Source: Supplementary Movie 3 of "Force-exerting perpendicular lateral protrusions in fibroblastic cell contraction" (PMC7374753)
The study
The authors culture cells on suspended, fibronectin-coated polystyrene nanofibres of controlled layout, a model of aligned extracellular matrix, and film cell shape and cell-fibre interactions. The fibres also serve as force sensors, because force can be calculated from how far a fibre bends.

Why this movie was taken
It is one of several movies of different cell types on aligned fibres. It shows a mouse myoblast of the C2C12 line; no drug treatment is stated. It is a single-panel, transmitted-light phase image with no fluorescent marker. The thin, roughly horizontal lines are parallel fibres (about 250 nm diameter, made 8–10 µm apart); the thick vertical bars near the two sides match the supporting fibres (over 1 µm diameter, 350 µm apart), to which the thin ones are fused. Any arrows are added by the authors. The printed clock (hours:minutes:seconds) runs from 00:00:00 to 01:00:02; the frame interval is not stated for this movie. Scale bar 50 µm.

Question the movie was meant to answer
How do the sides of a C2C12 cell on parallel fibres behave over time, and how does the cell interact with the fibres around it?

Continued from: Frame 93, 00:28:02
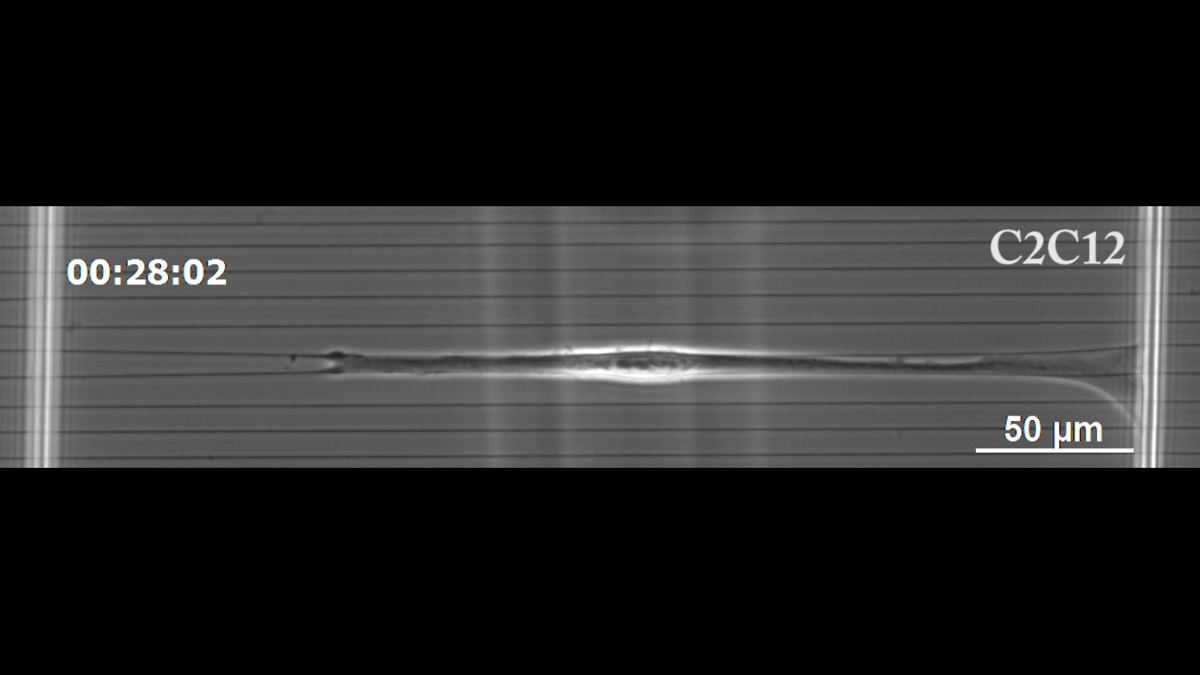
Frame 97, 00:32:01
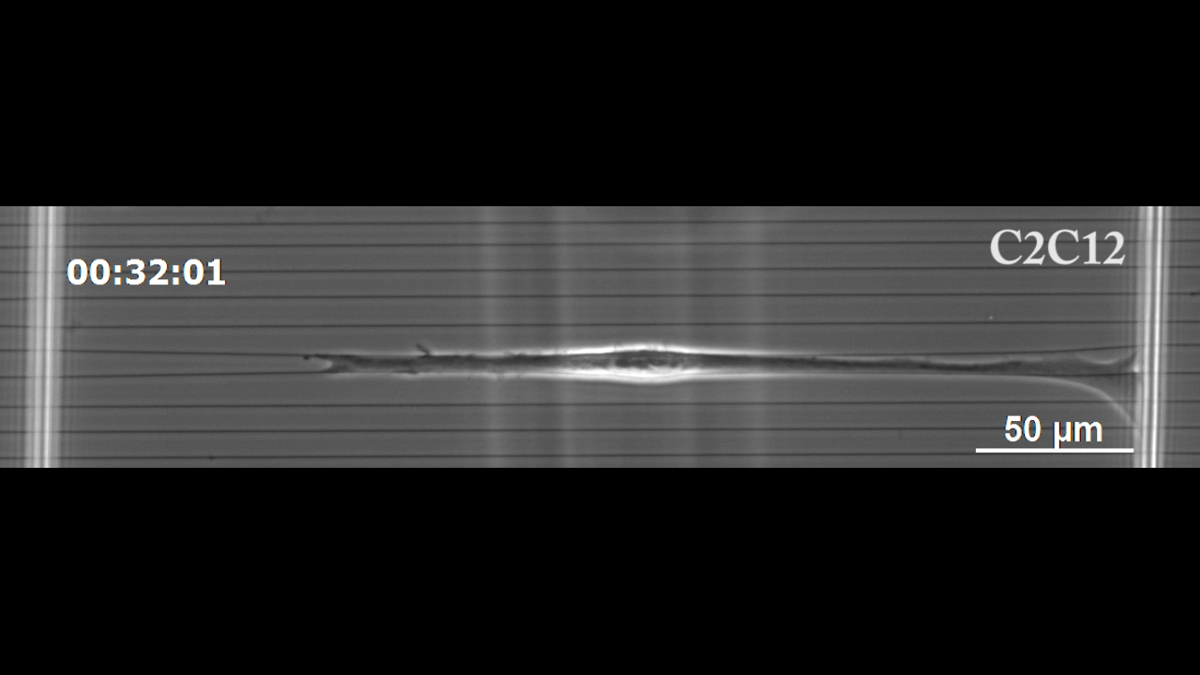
The myoblast has renewed its hold at the forked end while giving way in the arm and at the support fibre. The knobbed tip has become a thin extension with a dark end, about 6 µm farther along its fibre, while its partner has barely moved. The speck ahead has gone, making fixed residue less likely and fitting a thin process that was partly reeled back.

In the other arm, peeling has gone on: the cell's edge now lies up to about 3 µm from the flanking fibre and the gap reaches roughly 10 µm closer to the support fibre. Its border is paler and less sharp, so a thin film may still span part of it. One side of the fan now also curves inward beside that same fibre, probably because adhesions there released and contractile cortex rounded the free edge. The opposite corner still holds.

Side activity has shifted again. The body spikes are gone, while a slanted projection about 3 µm high and a smaller one on the opposite edge stand some 30 µm behind the tips. Neither reaches a neighbouring fibre. The gripped fibres beyond the fork converge at the same angle, so inward pull there is steady.

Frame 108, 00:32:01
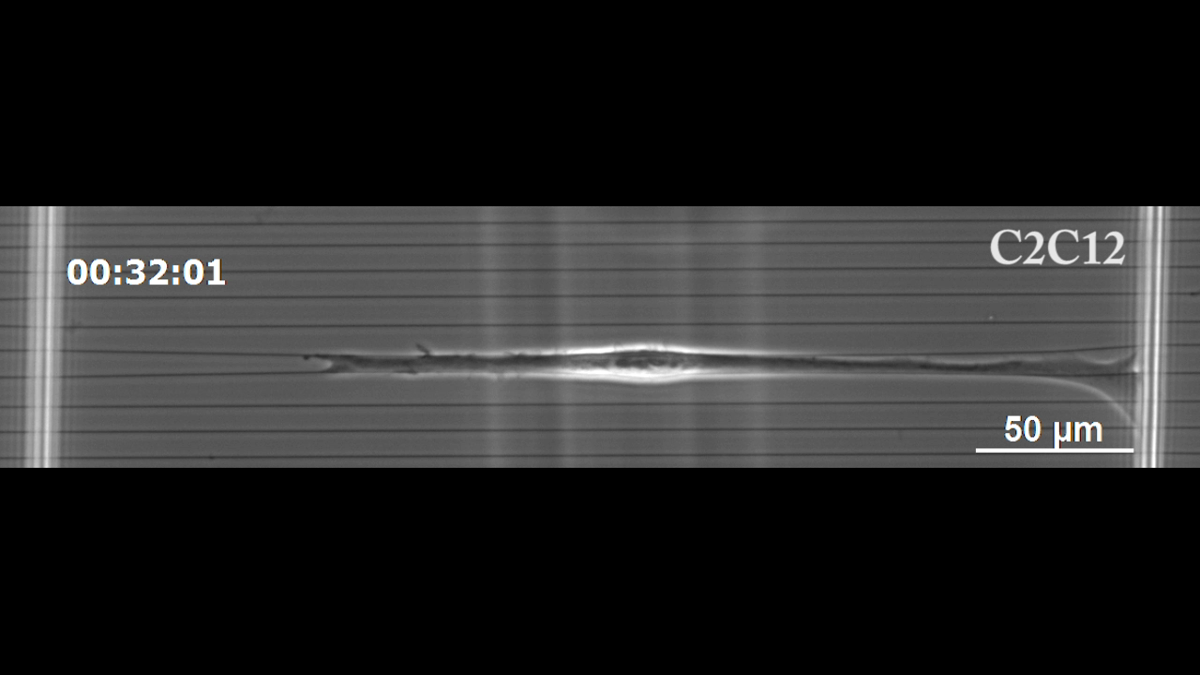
The myoblast does nothing new here: the clock still reads 00:32:01, and its tips, sides, body, fan and fibres are unchanged. This is one moment held on screen, so it says nothing about how long the slanted projection or the grip lasts.

The held view does show the side edge in more detail. The projection is a short, fairly thick strand leaning toward the forked end, with about 6 µm of open space between its tip and the next fibre. That fibre runs straight past it, so the projection is unattached and transmits no detectable pull. Between it and the cell body, the same edge dips inward by about 1 µm over some 12 µm, with small dark folds at both ends of the dip. Contractile cortex is probably bowing inward there between two points still held to the flanking fibre, a small version of the arc at the fan, although a local thickness change could look similar.

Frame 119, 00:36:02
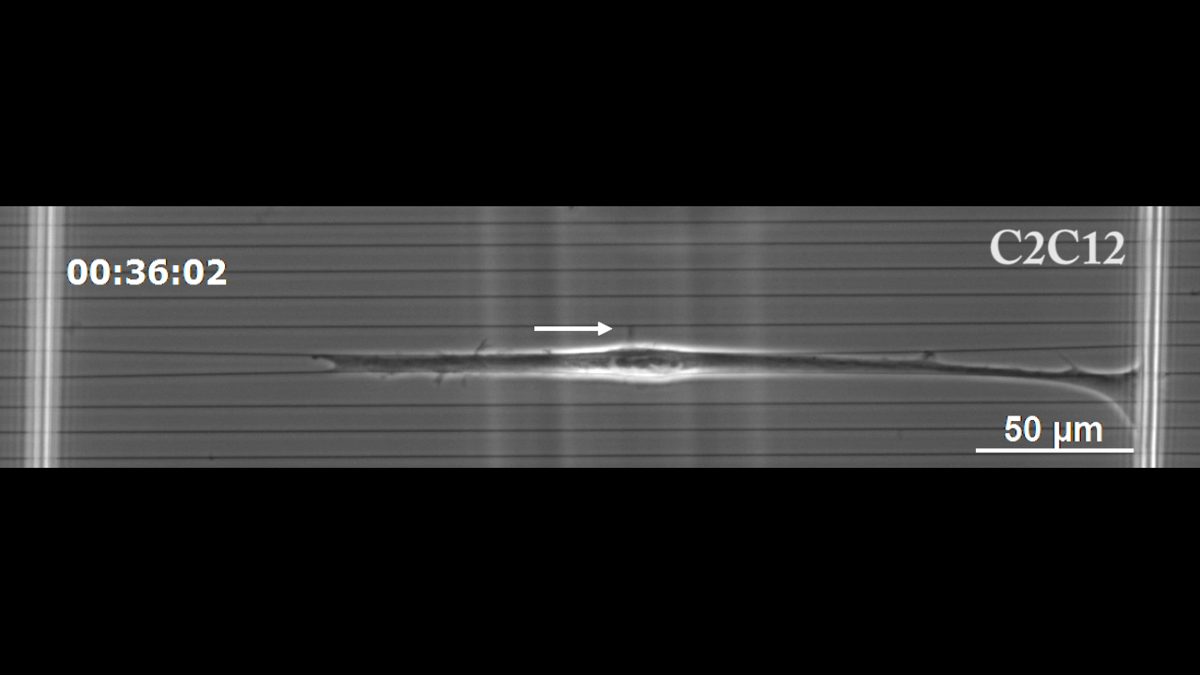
The myoblast has now extended a side protrusion far enough to meet a neighbouring fibre, and the contact already bears a small load. From the cell body, where earlier spikes stopped short, a faint strand crosses the last 4 µm beyond the halo and ends on that fibre, at the site the authors' arrow marks. It grew within four minutes, probably by actin assembly. The fibre has shifted about 0.3 µm toward the cell, most near the strand and tapering toward both anchors, while fibres the cell does not hold stay put. A taut fibre pulled at one place takes this shape, so integrins have probably bound fibronectin there and linked it to actomyosin.

Toward the support fibre, the arm has let go of one flanking fibre beyond a dark knob. Freed, that fibre has sprung outward by about 1 µm, which shows that the arm had been pulling it in and that adhesions there have released. A slanted strand near the fan points back to it, probably a retraction remnant.

New side spikes about 4 µm long stand between fork and body, the previous slanted one is gone, and the leading tip has withdrawn about 3 µm. The gripped fibres still converge beyond the fork.

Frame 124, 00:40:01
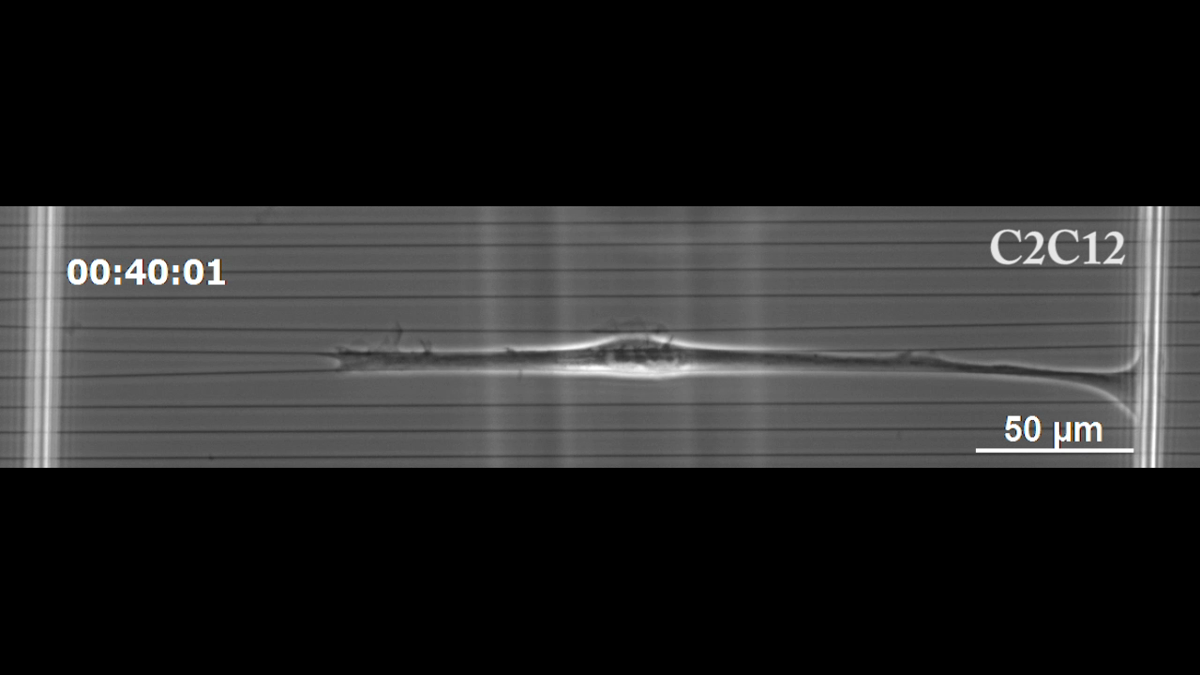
The myoblast has strengthened its side contact and now pulls the neighbouring fibre in hard. Near the spot the strand touched four minutes ago, the fibre bows about 2 µm toward the cell body, up from 0.3 µm, while unheld fibres on the cell's other side have not moved. The far fibre it already gripped is drawn in by about 0.3 µm too, as expected if contractile actomyosin pulls one fibre against the other.

The contact has also broadened. A faint, ruffled veil spreads about 3 µm beyond the fibre, and dark material lines the fibre for more than 20 µm. Branched actin probably widened the strand into a thin sheet, though the intermediate steps are not visible. The body's edge bulges 2–3 µm toward the fibre, as expected if the pull is mutual or the body is spreading along the new contact.

Behind the fork, a second strand has reached and crossed the same fibre, leaving a dark spot where they meet. The fibre bends inward there about 0.2 µm more than a single pull at the body would give, so this contact probably bears load as well. A shorter branched spike beside it stops in open space. The leading tip has withdrawn about 5 µm, and the strand near the fan is gone.

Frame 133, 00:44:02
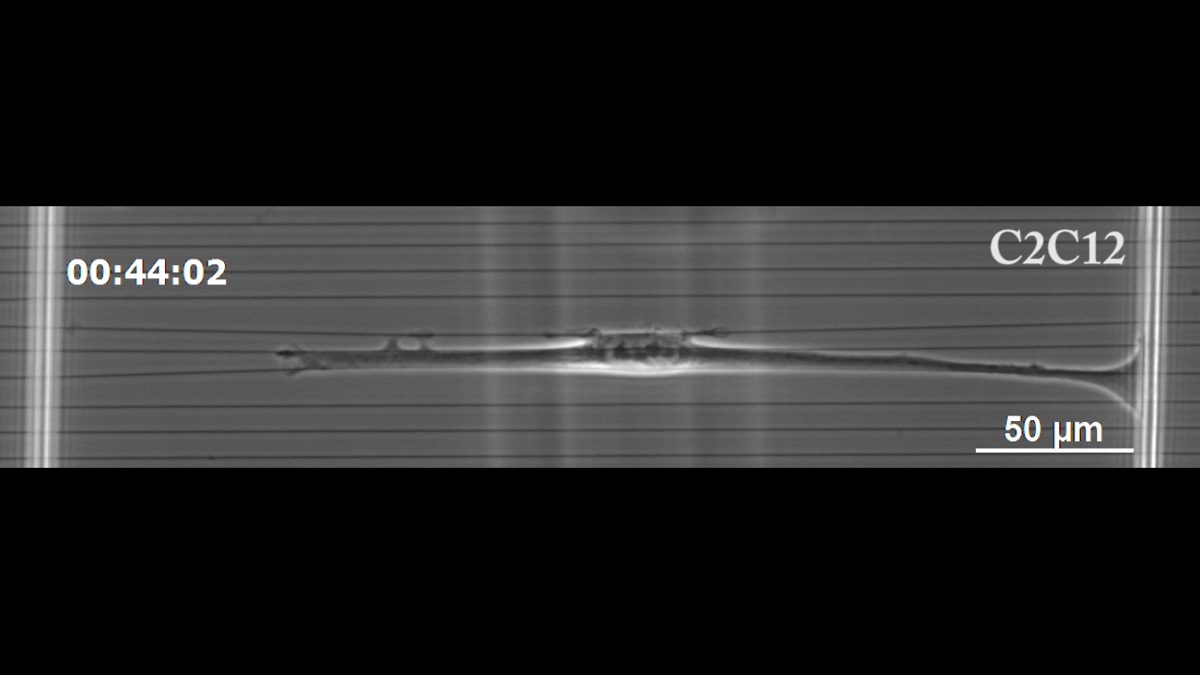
The myoblast has turned its side contact into a broad bridge and now holds the neighbouring fibre as part of its own edge. The gap beside the cell body has filled over about 28 µm, with the body's margin lying along the fibre. That fibre has moved about 1 µm farther inward, to roughly 3 µm in all, and the far gripped fibre has moved a little toward it, while unheld fibres stay put. Probably branched actin widened the contact into a sheet suspended between fibres, integrins added adhesions, and actomyosin raised the pull. In fibroblasts on flat fibronectin, filopodial adhesions likewise enlarge when a lamellipodium advances over them (PMC4167701). The veil beyond the fibre is gone, perhaps drawn onto it, and dark processes extend both ways along it, so the contact spans nearly 60 µm.

Behind the fork, two strands now join the same fibre, enclosing a small opening, with dark material along roughly 10 µm of it. Between them and the main bridge the fibre runs nearly level, about 3 µm inward, so this second bridge carries load too.

Both fork tips have advanced about 17 µm, reversing their retraction. The granules barely shift lengthwise, so the cell is spreading more than migrating.

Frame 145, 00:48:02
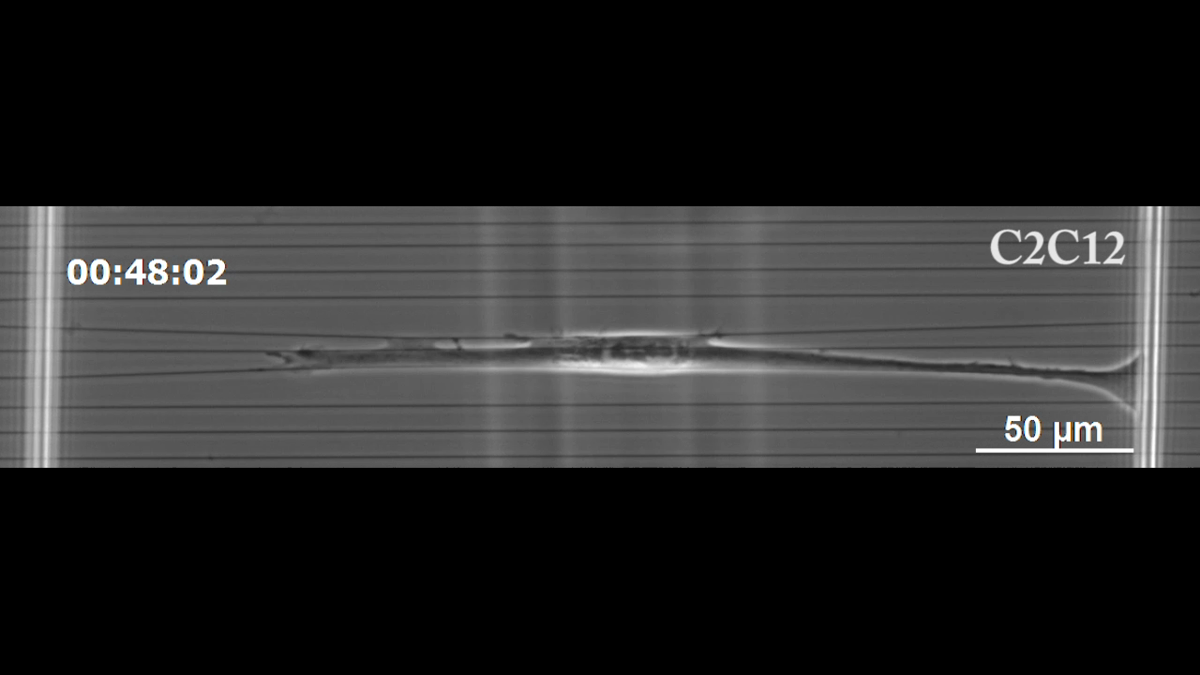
The myoblast is zipping its side onto the neighbouring fibre, and the two bridges are growing toward each other. The main bridge now spans about 55 µm, having filled roughly 18 µm more toward the fork but only about 5 µm toward the support fibre. The dark process ahead of it lies about 12 µm farther along the fibre. Probably the corner where free edge meets fibre acts as an advancing front, with branched actin filling the gap and new integrin adhesions securing it.

The second bridge has also filled into a sheet, with a small opening and strand now nearer the body, so about 20 µm of open gap separates them. The fibre has moved roughly another 0.5–1 µm inward while those beyond stay straight, so pulling has grown or spread over more contact.

The body's ruffled outer margin is now a smooth line along the fibre, suggesting a settled, tensed edge, and fine lengthwise streaks extend toward the fork as the body spreads. At the forked end one tip has gained only about 3 µm, but a thin, dark process now lies some 10 µm farther along the far original fibre. One corner of the fan has slipped back a few micrometres on the support fibre.

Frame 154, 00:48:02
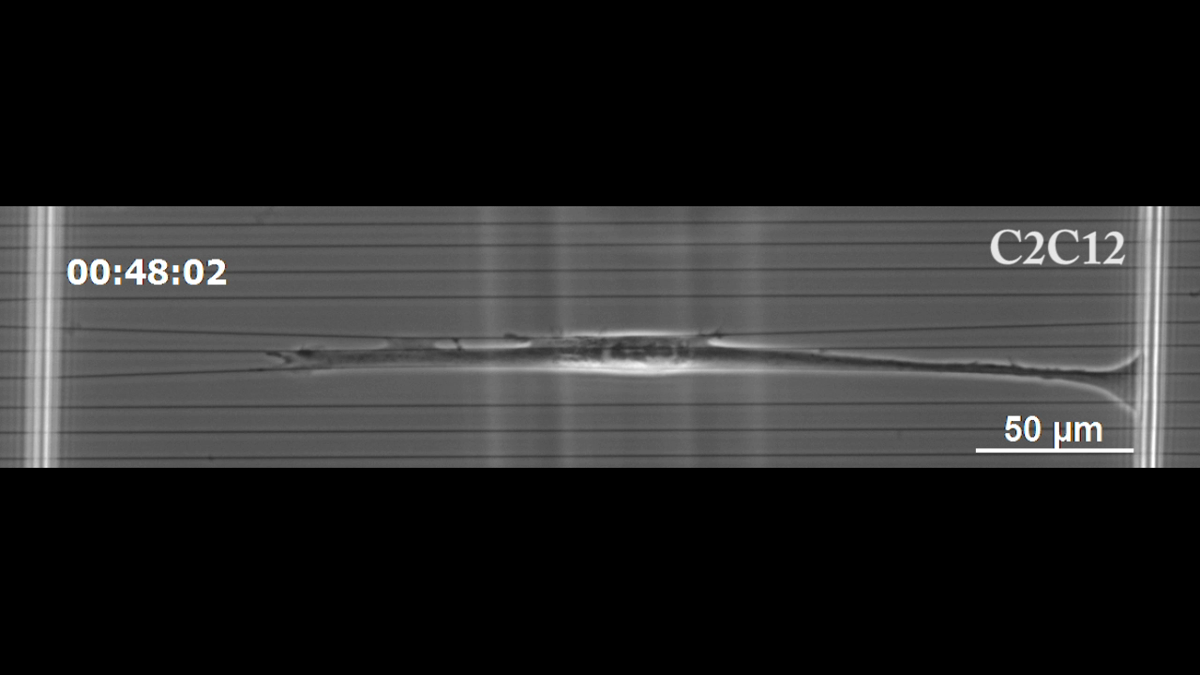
The myoblast does nothing new here: the clock still reads 00:48:02, and the bridges, tips, arm, fan and fibres are unchanged. This is one moment held on screen, so it says nothing about how fast the bridges zip or how stable they are.

The held view does show how far the side attachment's pull reaches. The captured fibre slopes almost straight from the main bridge toward the support fibre, while the next fibre out stays level. A taut fibre loaded at the contact would take this shape, so the load is probably borne at the bridge rather than along the bare stretch.

The arm shows the contrast. Two small spikes about 10 µm apart rise from its edge toward the flanking fibre it has left, the taller stopping roughly 3 µm short. That fibre shows no local kink, so neither spike pulls detectably. They could be new actin probes or retraction remnants.

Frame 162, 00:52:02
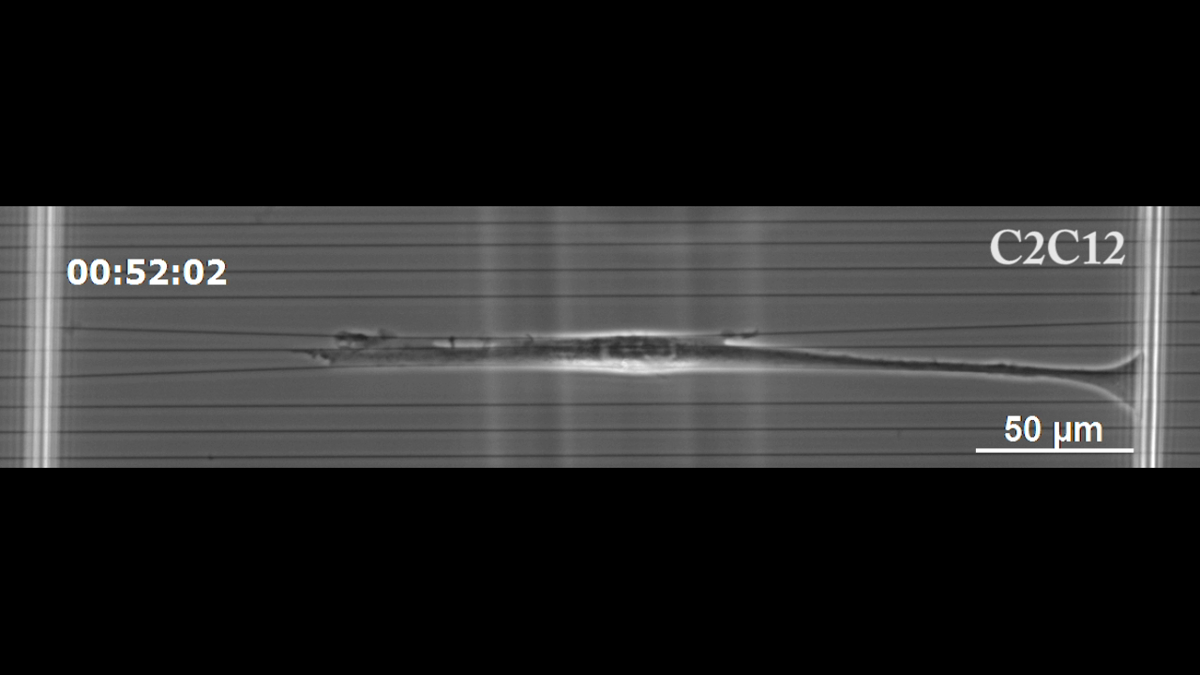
The myoblast is moving its forked end onto the captured fibre, gaining hold there as it gives up reach elsewhere. The second bridge has advanced about 17 µm toward the fork, ending in a dark, ruffled front along that fibre. Meanwhile the old tip on the near original fibre has withdrawn roughly 10 µm, the thin process on the far one has gone altogether, and the two have merged into one ragged end. Actin assembly and new integrin adhesion probably drive the advance as adhesions on the original fibres let go. Membrane and cytoskeleton may be redirected from one to the other, though the coincidence does not prove a link.

The main bridge has zipped another 12 µm toward the fork, leaving an opening about 18 µm long that a single strand still crosses. Toward the support fibre it gains only about 5 µm, with a thin process probing ahead.

The captured fibre has barely moved further inward despite the longer contact, so pull has probably levelled off or is shared along it. The granules also stay put, while the body's contents now fill out to the captured fibre. The arm's two spikes have largely gone, fitting unattached protrusions that are resorbed.

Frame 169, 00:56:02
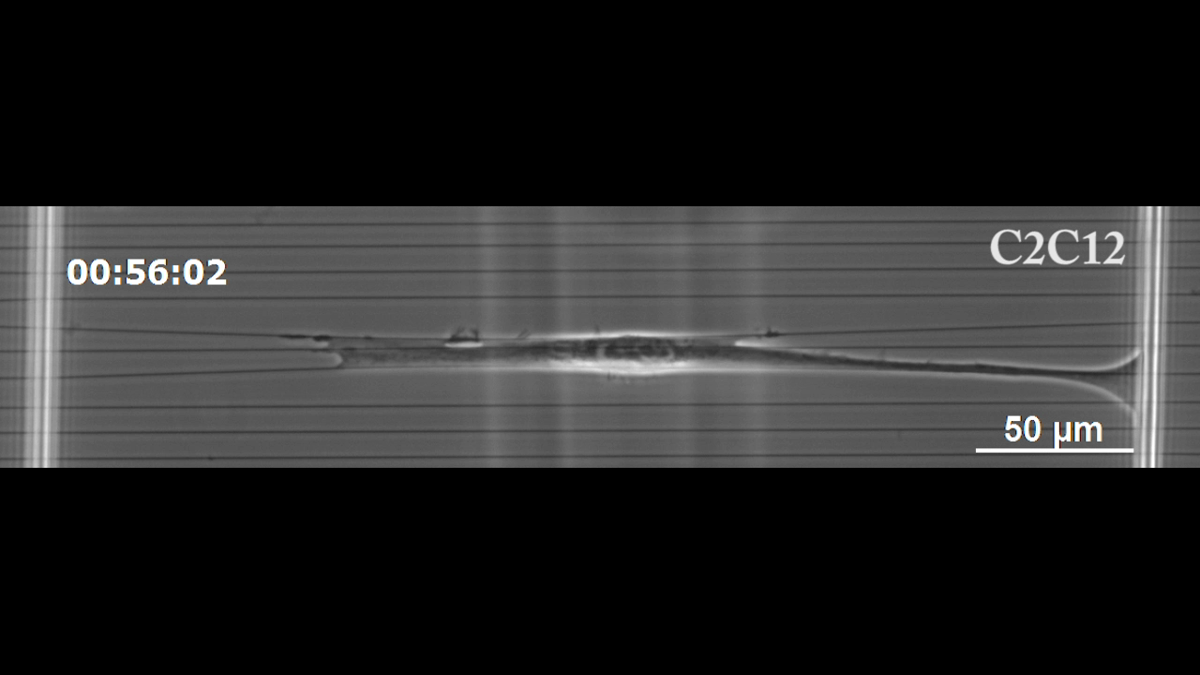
The myoblast is completing the shift of its forked end onto the captured fibre, which now carries its leading process. The dark, thin front has advanced about another 17 µm there, while the ragged end on the original fibres has withdrawn roughly 5 µm into a smooth concave arc. Actin assembly and new adhesions probably drive the advance, with adhesions on the old fibres releasing under a contractile edge. This is the second interval to pair gain with loss, which strengthens the redistribution idea without proving it.

The two bridges have nearly fused: the opening between them has shrunk to about 12 µm, with ruffles on the fibre beside it perhaps marking active filling. Toward the support fibre, zipping adds only 3–4 µm. The captured fibre creeps inward by only 0.1–0.3 µm, most of it near the advancing front, so longer contact adds little deflection.

The cell body now also sends fine spikes about 3 µm from its opposite side. They stop roughly 8 µm short of the next fibre, which stays straight, so that side is probing without attachment.

